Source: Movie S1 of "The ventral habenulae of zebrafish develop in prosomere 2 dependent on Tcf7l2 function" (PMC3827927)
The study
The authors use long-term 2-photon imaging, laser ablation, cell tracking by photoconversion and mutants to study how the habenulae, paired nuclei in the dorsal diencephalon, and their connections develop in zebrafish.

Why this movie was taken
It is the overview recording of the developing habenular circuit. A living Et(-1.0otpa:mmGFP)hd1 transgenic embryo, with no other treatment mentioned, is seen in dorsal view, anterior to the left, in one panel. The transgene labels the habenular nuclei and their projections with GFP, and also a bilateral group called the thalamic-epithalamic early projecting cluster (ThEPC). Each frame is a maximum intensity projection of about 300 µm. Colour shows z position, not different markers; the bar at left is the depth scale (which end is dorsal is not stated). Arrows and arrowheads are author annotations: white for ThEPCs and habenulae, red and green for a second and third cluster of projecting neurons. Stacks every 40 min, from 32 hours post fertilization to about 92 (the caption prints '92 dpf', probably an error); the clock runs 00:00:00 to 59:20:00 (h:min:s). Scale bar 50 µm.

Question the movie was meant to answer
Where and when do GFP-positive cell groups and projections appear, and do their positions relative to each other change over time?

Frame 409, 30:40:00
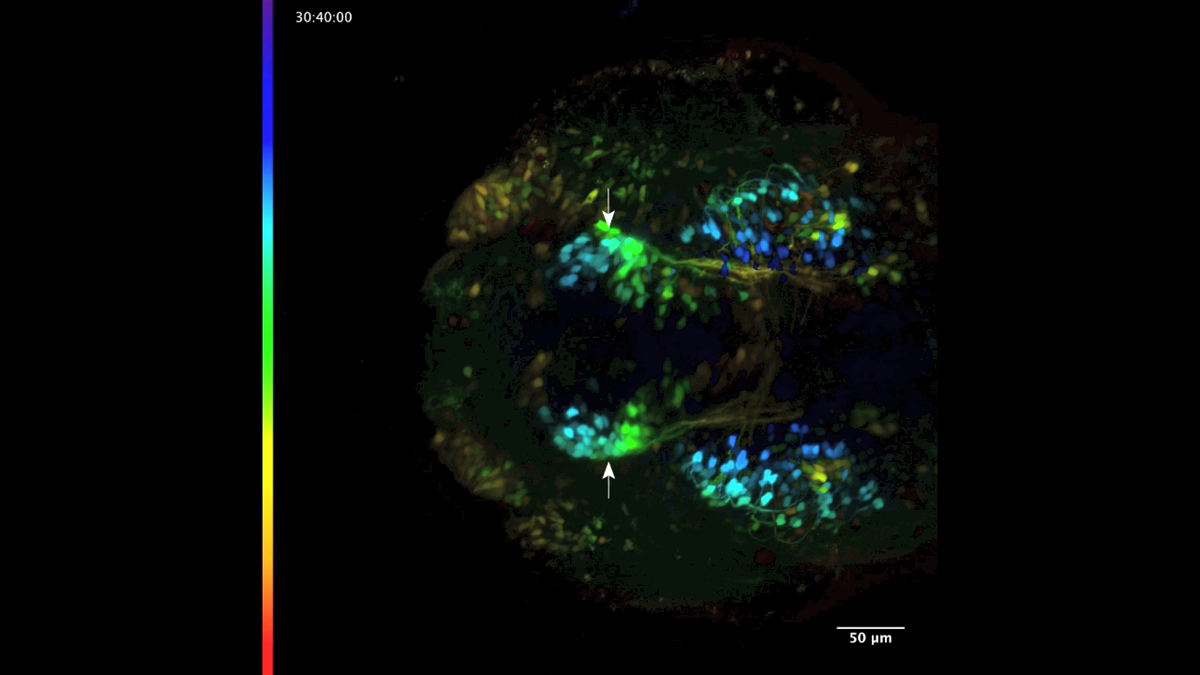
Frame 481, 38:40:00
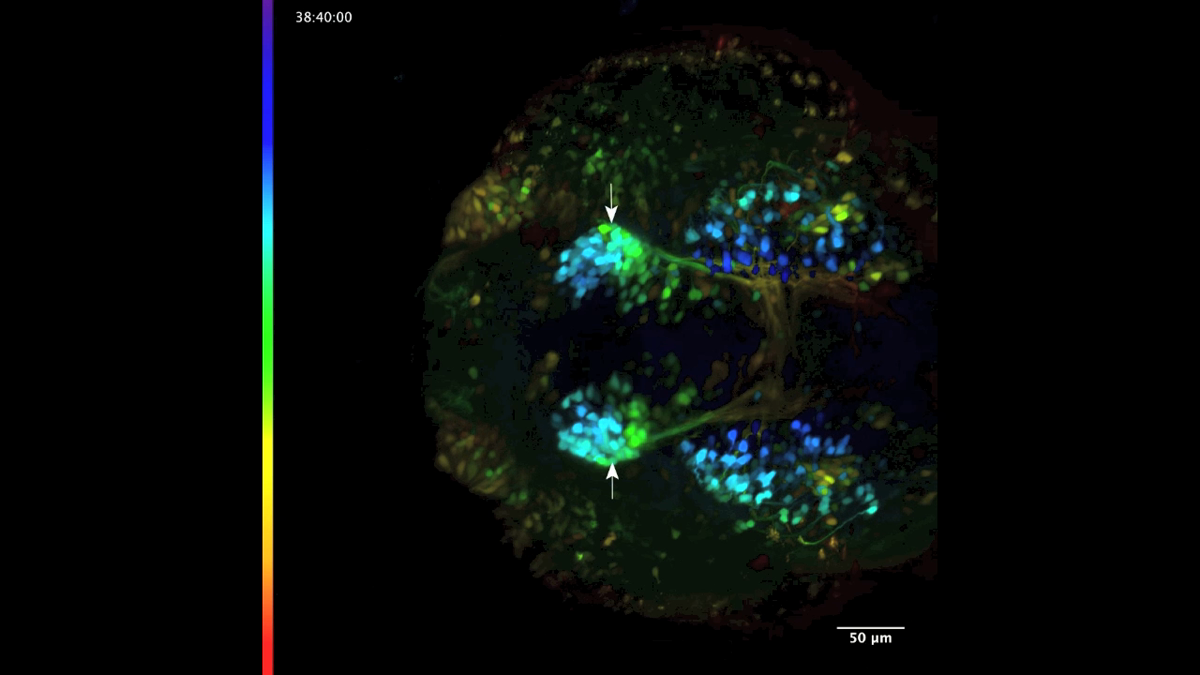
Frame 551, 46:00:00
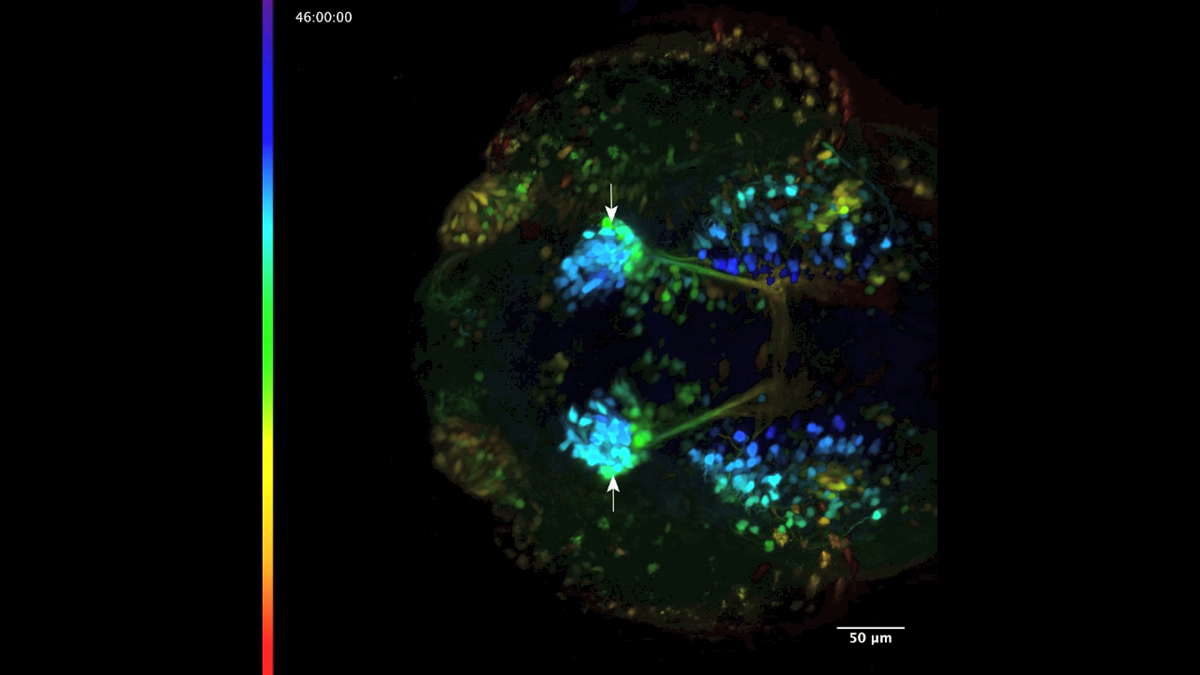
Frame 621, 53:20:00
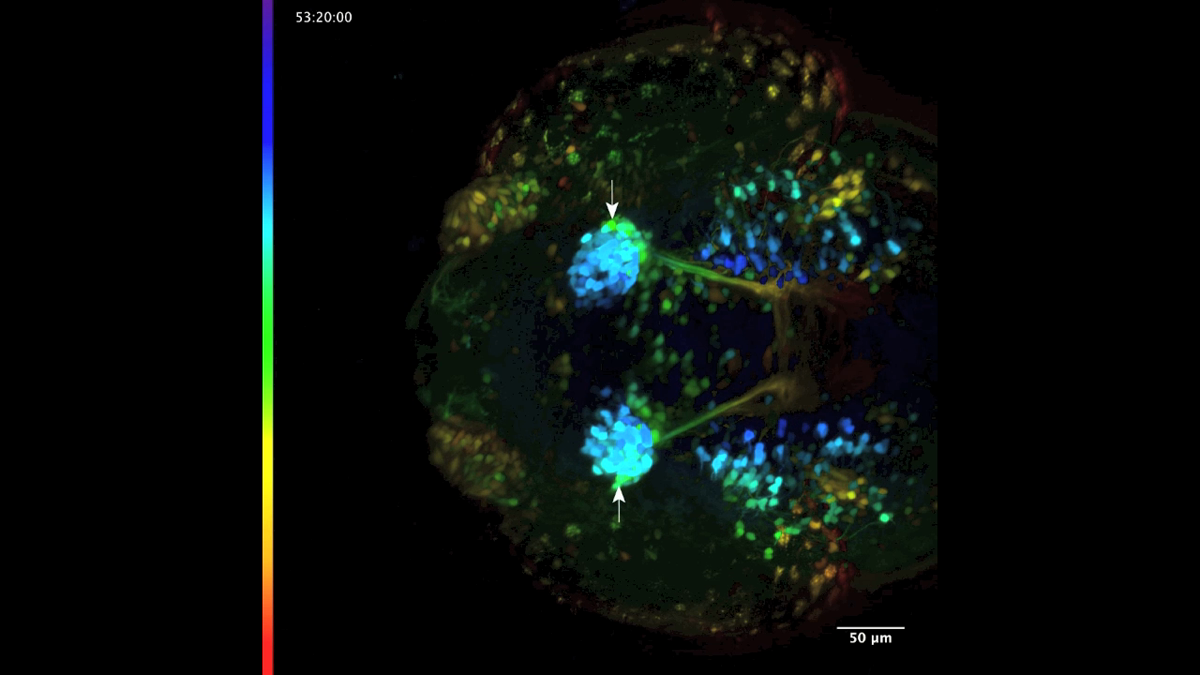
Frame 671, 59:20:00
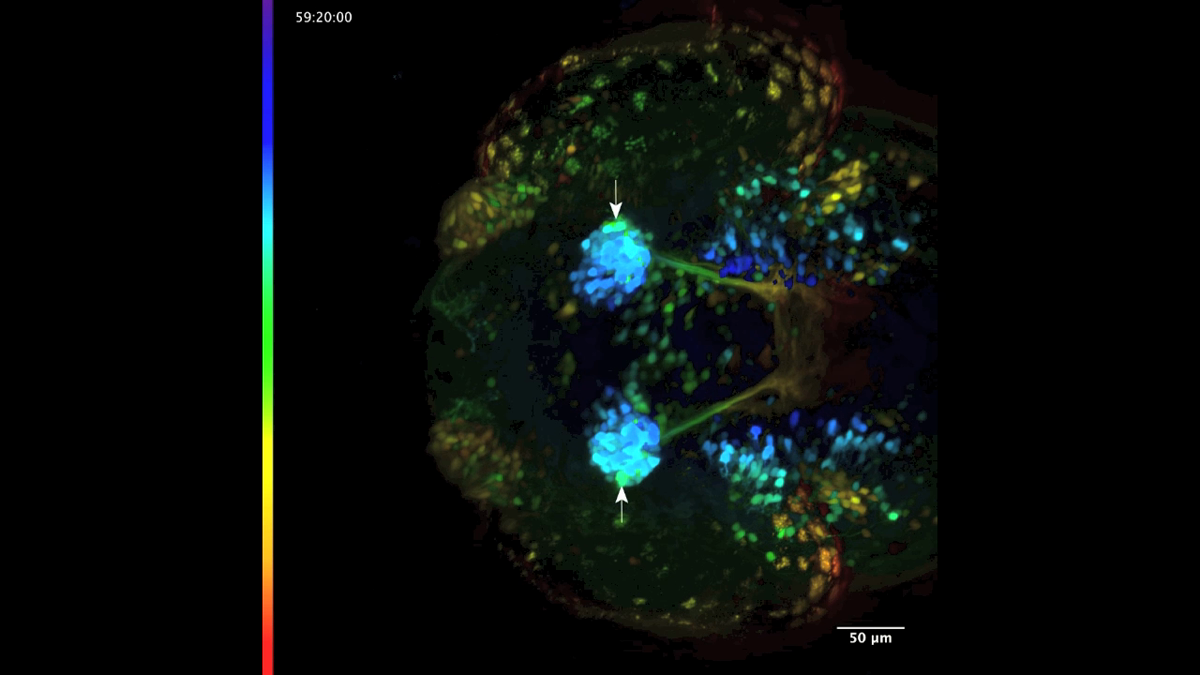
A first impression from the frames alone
Habenula-ThEPC axis swings from anterior-posterior toward medial-lateral on both sides, as if each complex turns as a unit. Seen: at 30:40 each habenula lies anterior to its ThEPC. From 38:40 to 46:00 the ThEPC shrinks to posterior and lateral rims. By 59:20 it is a small lateral cap with habenular cells medial to it and over it. The lateral ThEPC cells stay near the lateral margin, and the tract exit remains posterior. Inference: a mirror-image rotation or folding of the whole complex explains both the changed neighbour relation and the rounding better than overgrowth alone. Reporter onset in new medial or shallower habenular cells, with overlap in the projection, remains a rival explanation.

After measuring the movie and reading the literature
Growing habenula covers its neighbour; no rigid turn
In one live zebrafish embryo the habenula seems to swing from in front of a neighbouring cell group to its inner side, but in the flattened image this looks mainly like the habenula enlarging, moving back and covering that group rather than both turning together, and folding in depth remains untested.

What could not be tested comes first: there are no z-stacks or 3D tracks, so folding in depth stays open, and this is one embryo with two complexes.

The habenula and the thalamic-epithalamic cluster (ThEPC) do change their apparent arrangement. At 30:40 habenular cells lie in front of the ThEPC; by 59:20 they form a round mass with a small ThEPC cap at its outer edge. In 2 of 2 complexes the line from visible ThEPC to habenula swings from about 5° to about 70°, though the end value varies with threshold, most on the bottom side (48-86°).

The proposed cause, each complex turning as a unit, is not supported in the plane of the image. The line between a lateral ThEPC cell and the posterior cluster near the tract exit turns slightly the wrong way in 2 of 2 complexes up to about 46 h. Dense flow over the complexes reads -1° and -9° where about -65° and +65° are needed. The flow test can see such a turn: with new bright cells appearing on top, simulated 65° turns read 53-64° in 5 of 5 runs and unturned tissue reads zero in 5 of 5.

What is seen is a habenula whose bright area grows eight- to nine-fold and spreads back 28 and 40 µm over the place where the posterior ThEPC was visible; rising brightness contributes to this. Shifting the early ThEPC and hiding it under the real habenular outline matches the remaining ThEPC better without rotation in 4 of 6 comparisons, ties in one and loses in one; the last two, both late on the bottom side, are poor fits either way. The axis angle cannot separate the models, and for the top complex neither reaches the observed 71°.

One measurement leans towards the reader. The early habenular patch alone turns about 15° in the predicted direction on both sides, which the static control does not produce. A local turn added to growth is therefore plausible, though the real layers overlap more than in the control and the ThEPC does not join in.

Movie S3, another animal at 4 dpf, shows converted ThEPC-derived cells laterally in shallow slices and along the posterior-lateral rim and tract exit in deeper ones. That fits hiding but has no time axis; movie S2 stops too early.

The paper reports the neighbour change in text and Figure 1, with some ThEPC cells staying outside the habenula, and photoconversion shows that thalamic cells enter the ventral habenula. Lineage work on dorsal habenular progenitors fits growth by adding neurons; that step is my inference. I found no report of rotation.

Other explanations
1. Rigid in-plane mirror rotation of the whole complex by about 65°. Against: flow and anchors, 2 of 2 complexes each; overlap worse in 4 of 6. For: bottom late point, 1 of 6. About 4%.
2. Local turn or shear of the early habenular patch, added to growth. For: blue flow -15° and +14.5°, mirror-image, predicted sign, 2 of 2, not made by new bright spots alone in 5 of 5 static controls; about 30° of the top swing unexplained. Against: few points, strongly non-rigid fit, real layers overlap more than in the control, green does not join in. About 40% as a contributor.
3. Out-of-plane folding, the habenula rolling dorsally over the ThEPC. For: median blue depth goes 105-108 to 88-92 µm on the colour bar while a tectal percentile goes 81 to 75. Against: new bright dorsal cells give the same shift; rim and tract exit stay put. Not testable here. About 20% as main cause.
4. Migration of ThEPC cells into the lateral habenula (authors' view): supported for some cells by photoconversion (average 14 cells, n = 8). Compatible with the best explanation; does not alone explain the loss of visible posterior green.
5. Embryo drift or turning: olfactory landmarks on the two sides move only about 3-12 px. Unlikely.

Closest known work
PMC3827927 (source, opened): same movie and same change of neighbours, with ThEPC cells ending lateral to the dHb and contributing to the vHb. Differs: no measured axis, no test of rotation. What is left as new is only a measurement arguing against an in-plane rigid turn in one embryo.
PMC4164515 (opened, passages): dbx1b lineage gives dorsal but not ventral habenula, progenitors at the ventricle and neurons dorsal and lateral; compatible with growth by addition, no rotation in passages read.
PMC4194317 (opened, passages): Tcf7l2 in dHb asymmetry, cites the source; no match for rotation.
PMC4844923, PMC6677535, PMC4936704: openings in search lists only, not opened. No search result described a habenula-thalamus rotation.

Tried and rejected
Loose-box centroids: contaminated by scattered medial cells. Centroid angle as a test between models: static and rotated models overlap, so my first use of it as support for overgrowth is withdrawn. Major-axis orientation of the blue mass: nearly round on the left, aspect mostly 1.04-1.25. Blob counts (5 to 18 and 2 to 16): limited by merging and saturation. Anchor tracks after about 46-52 h: slid onto the tract. First robustness script returned nothing; split and rerun.

